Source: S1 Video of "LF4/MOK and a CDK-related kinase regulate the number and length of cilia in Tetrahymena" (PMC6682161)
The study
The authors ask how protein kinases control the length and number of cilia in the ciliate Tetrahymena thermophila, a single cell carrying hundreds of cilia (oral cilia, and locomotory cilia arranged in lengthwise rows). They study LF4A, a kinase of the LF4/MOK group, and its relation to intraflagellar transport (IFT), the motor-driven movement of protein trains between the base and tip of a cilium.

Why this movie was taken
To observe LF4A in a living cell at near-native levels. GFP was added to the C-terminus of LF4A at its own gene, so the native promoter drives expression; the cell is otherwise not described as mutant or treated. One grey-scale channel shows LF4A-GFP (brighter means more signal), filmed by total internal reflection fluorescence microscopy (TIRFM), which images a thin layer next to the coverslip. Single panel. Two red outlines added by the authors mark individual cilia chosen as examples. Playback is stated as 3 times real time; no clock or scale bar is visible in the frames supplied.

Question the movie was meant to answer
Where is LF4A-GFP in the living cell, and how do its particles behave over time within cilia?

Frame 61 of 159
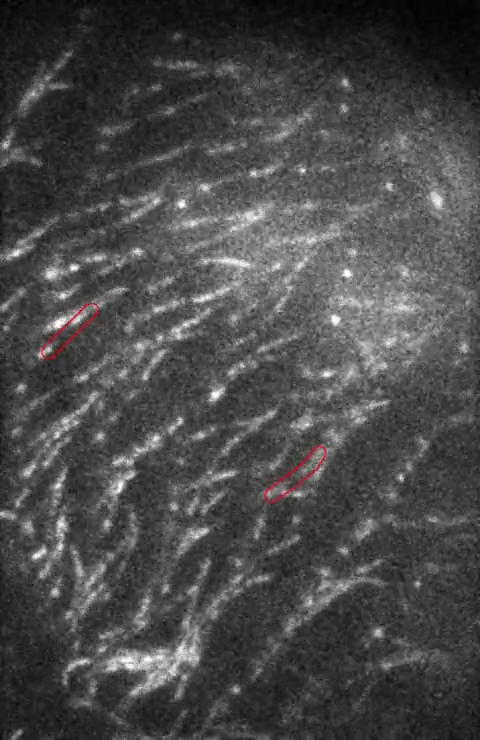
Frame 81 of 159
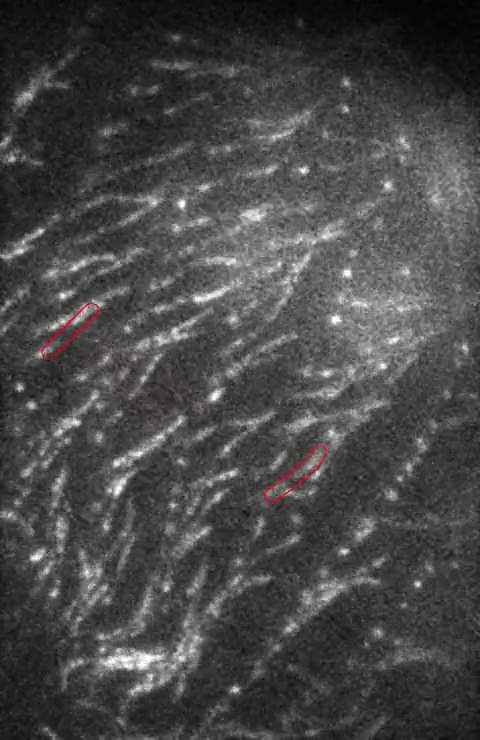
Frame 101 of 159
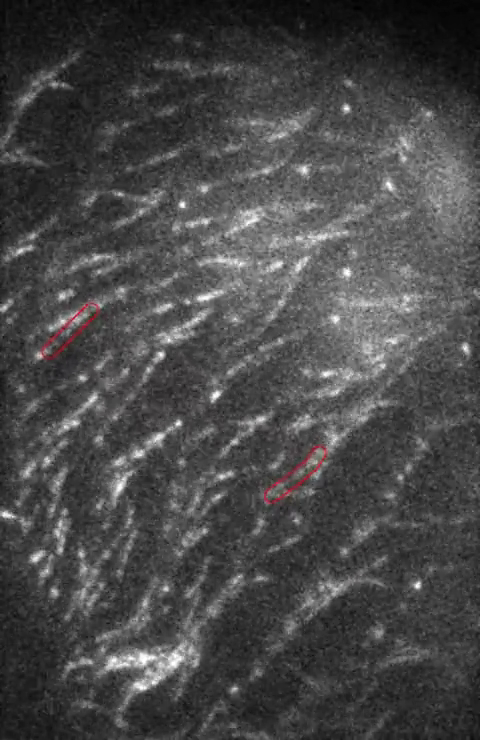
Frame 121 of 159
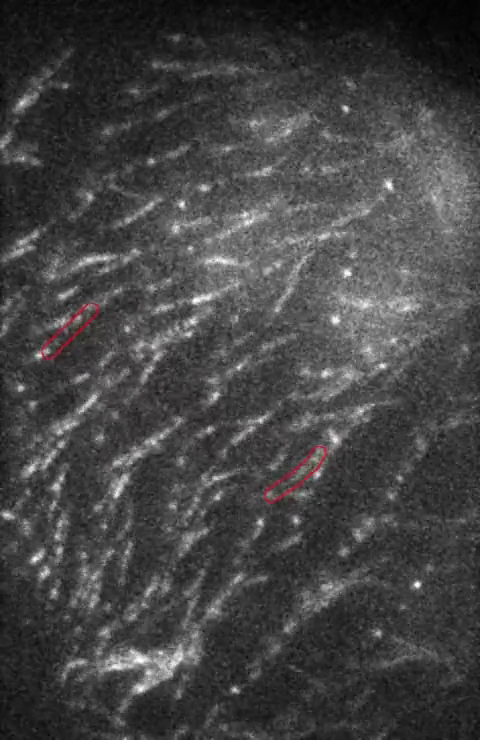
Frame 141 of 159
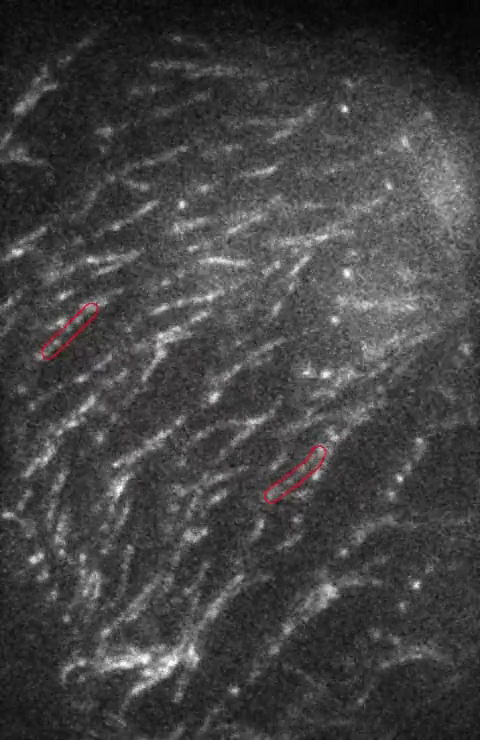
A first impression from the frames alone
A parked LF4A cluster starts moving while another in the same cilium stays. Seen: a punctum that had rested sets off at about frame 88, climbs smoothly and merges with the bright upper segment near frame 104, while the lower-end spot stays put. Inference: docked LF4A may be picked up by an IFT train, so stationary and transported pools could exchange. This would let the cilium redeploy the kinase without importing more. A train passing over the resting site, or a long-paused train restarting, would look similar.

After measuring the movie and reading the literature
Slow-starting LF4A particle, beside kinase that stays put
In one cilium of one living Tetrahymena cell, a faint spot of the length-control kinase LF4A crept up from the edge of a resting cluster, sped up and left, while the spot at the cilium's end stayed put; this single event in one colour cannot show whether resting kinase was picked up or a slow transport train simply sped up.

LF4A restrains cilium growth, and the authors found that in living Tetrahymena most of it sits still along the cilium while a little moves like IFT cargo. Was a sitting particle seen to become a moving one? The deciding test, an IFT channel showing whether a train arrives first, cannot be run here, and there is one event in one cilium.

The moving particle is real. It leaves s 26 (pixels from the lower-left end) at frame 88 and reaches s 45-46 at frames 104-105. Its track score, 12.0, exceeds 20 time-shuffles of the same cilium (highest 7.6); some of 37 other cilia score similarly. The end spot stays constant.

Two results go against the first reading. Profiles show signal creeping out of the lower cluster from about frame 72, through s 23 to s 25, before the fast run. And the place where the particle seemed parked held a faint spot that, after a brief dip, returned to its former level, 181+-16 before and 178+-10 after. Whether it briefly stopped depends on the background model, and the slow-path signal just before departure is modest, 2.7 against 0.4.

The lasting loss is lower. The cluster's distal edge, s 15-21, lost 1638+-189 units, close to the mover's 1864+-232, while s 9-14 barely changed. Controls disagree on how unusual this is: 22% of coarse windows lose as much, but only 0.38% of 3,668 brightness-matched windows do, though 9 of 36 cilia contain one. I take departure from inside the cilium as likely, not proven.

How it departed is untested. S2B Fig has a DYF1 track that lies flat near the base and then climbs, and some S2 movie tracks creep and then speed up, uncounted. A stalled or slow-starting train carrying LF4A is the simplest account (about 50%); pick-up of docked LF4A follows (about 28%). Two of nine other strong S1 tracks also favour a slow start, too few to generalise. The match to IFT speed is inferred, since frame rate and pixel size were not found.

The authors marked this cilium as a rare one with mobile LF4A, so movement beside immobile particles is theirs; a switch is not described in the text read. The nearest opened paper reports that ARMC2 unloads and re-binds to later trains in Chlamydomonas. What remains new is one candidate departure of a native length kinase from a stationary cluster edge.

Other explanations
1. Docked LF4A at the cluster edge picked up by a train (about 28%). For: loss 1638+-189 v mover 1864+-232, s 9-14 unchanged; such a loss is rare per brightness-matched window (0.38%). Against: 9 of 36 cilia have one somewhere, coarse windows give 22%; no train seen arriving; the site named by the first reader keeps its signal; a restarting stalled train gives the same balance.
2. Fresh train from the base passing unresolved through the lower cluster while that cluster separately fades (about 12%). For: the cluster hides anything at s 8-18; s 10-15 had faded from 105 to 74 before the event. Against: it needs a rare loss (0.38%) to coincide in place and time; s 9-49 total falls after the particle leaves.
3. Diffusion drifting one way (about 5%). For: the paper marks diffusion in Fig 2E. Against: smooth one-way run of about 20 px.
4. Sway, focus or compression artefact (about 5%). For: compressed video, overprinted outline, signal near the tip changes at about f90. Against: drift below 0.6 px, steady end spot, score above shuffles.

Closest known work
Nearest: PMC8789290 (passages opened). Chlamydomonas ARMC2, an IFT cargo adapter, 'similar to other proteins transported by IFT' unloads along the flagellum and re-binds to subsequent trains (data not shown). Same: exchange between trains and the shaft. Differs: protein, organism, and ARMC2 diffuses between rides. Left as new: only a candidate departure of a native length kinase from a stationary cluster edge, n = 1.
PMC6682161 (opened; source): same protein, immobile and IFT-speed particles in one cilium; switching not described in the text read.
PMC12711092 (passages opened): Chlamydomonas length kinase CDKL5-GFP has a base-enriched pool, low-processivity IFT and marked dissociation from IFT; I saw no pick-up from a docked site in those passages.
PMC4171540 (opened in part): overexpressed GFP-MOK and GFP-ICK move at IFT speeds; no switch in the part read.
PMC4519115 (opened): GFP-tubulin by IFT and diffusion; no switch described.
PMC9300729, PMC3736543: abstracts only.

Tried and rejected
Drift: rejected. Chance track: rejected by shuffles. Single constant-speed track over f60-108: 27-28% of variance against 34-48% for two-phase paths. Loss at the first reader's resting site: not found. Mass balance as decisive: not accepted; coarse control 22%, matched control 0.38% of windows but 9 of 36 cilia, and it cannot separate pick-up from a restarting train. Slow start as a general property of LF4A movers: not supported, 2 of 9 other tracks. Matching to a Fig 2E panel by eye: failed.

